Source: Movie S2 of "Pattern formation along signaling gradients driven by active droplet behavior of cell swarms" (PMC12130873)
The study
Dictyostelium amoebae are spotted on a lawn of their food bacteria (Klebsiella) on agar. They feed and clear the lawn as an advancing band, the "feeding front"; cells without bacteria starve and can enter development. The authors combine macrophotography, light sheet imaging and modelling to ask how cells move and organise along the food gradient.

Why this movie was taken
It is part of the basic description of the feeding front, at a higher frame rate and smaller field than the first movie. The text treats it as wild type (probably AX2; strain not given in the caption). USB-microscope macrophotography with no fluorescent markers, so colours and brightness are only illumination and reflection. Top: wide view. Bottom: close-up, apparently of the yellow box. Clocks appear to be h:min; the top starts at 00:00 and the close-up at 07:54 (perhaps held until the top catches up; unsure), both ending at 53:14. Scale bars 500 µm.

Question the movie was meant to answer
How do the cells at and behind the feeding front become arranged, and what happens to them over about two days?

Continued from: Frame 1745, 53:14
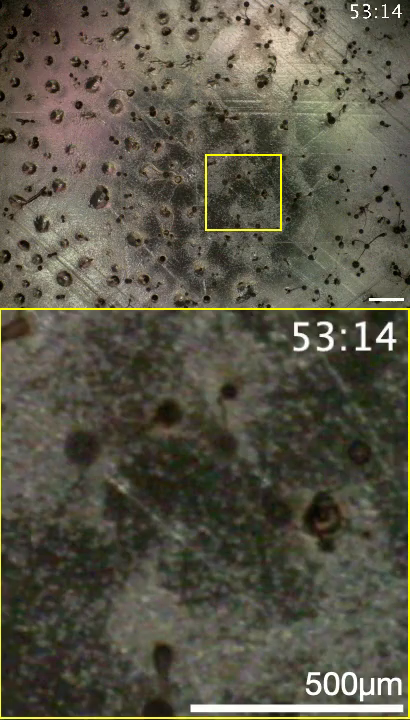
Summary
Dictyostelium amoebae turn a bacterial lawn into a travelling food gradient: cells in the front feed, while those behind starve and develop. The front enters the box at about two hours, advances at roughly 2–3 µm per minute and leaves the field at about 33 hours. The layer behind its crest opens (from 06:16) and tears into cohesive groups. In the close-up a small mound is freed by 08:28 and a tadpole-shaped finger by 08:58. A third strip beads into three groups by 11:10, and the finger divides into two mounds by 15:40.

About 2 mm behind the front, cells stream and aggregate. In the box, aggregates form on open ground from 17:22. One becomes a slug by 26:52, crawls about 600 µm and rounds up by 28:58. The other divides: its larger part leaves as a slug, and its smaller part and the rounded slug fruit by 34:10. Shed mounds in the box change later, probably because they starve later. The largest reorganises from 26:52, taking in some streams, and fruits by about 43:20. Neighbours disperse from 37:40 and a new aggregate gathers cells, becoming a slug by 47:04 and culminating by 50:46.

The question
The movie answers this partly. It shows the arrangement clearly: a thin edge, a crest roughly 120–130 µm behind it, a smooth layer, then shed groups that stay put (07:06, 11:10). Behind them come streams, aggregates and fruiting bodies, in an order that broadly follows the front (11:10, 29:18). Fates over two days are also visible: most large mounds outlast aggregation on the ground beside them, then either reorganise in place or disperse and re-aggregate (29:18–53:14). It does not show why. Single cells, bacteria, cAMP and forces are unseen, so food-limited advance, tension-driven shedding and starvation timing remain inferences. Companion movies help: light-sheet views show a single multilayered hump of cells that lengthens, dips and splits, and colonies lacking the adenylyl cyclase ACA shed mounds but show no streams or fruiting bodies. Shedding therefore does not need the cAMP relay, whereas the later steps probably do. Some mounds have not developed by the end, and slugs crawl among them.

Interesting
1. Shed groups tear, round up, bead at about 220 µm spacing and pinch apart like viscous drops. Surface tension from cell adhesion could set group size. The shapes are clear; the mechanism is moderately likely. Track sparsely labelled cells to separate flow from crawling, and compare adhesion and myosin II mutants.

2. Mounds in the box outlast the first aggregates beside them by many hours. The delay is clear, but its cause is not. Retained food is a weak guess, because light-sheet views show little bacterial signal in freed groups; hidden or half-digested bacteria, or crowding itself, could still delay development. Use fluorescent bacteria with a cAMP or early developmental reporter, and transfer mounds to clean agar to see whether the delay persists.

3. The largest mound divides into several bodies and develops largely in place, whereas smaller neighbours disperse. Mound size might determine whether an organising centre forms inside. I am unsure, with so few mounds followed closely and streams joining the largest one. Score fate against size in many mounds, and image cAMP waves to locate centres.

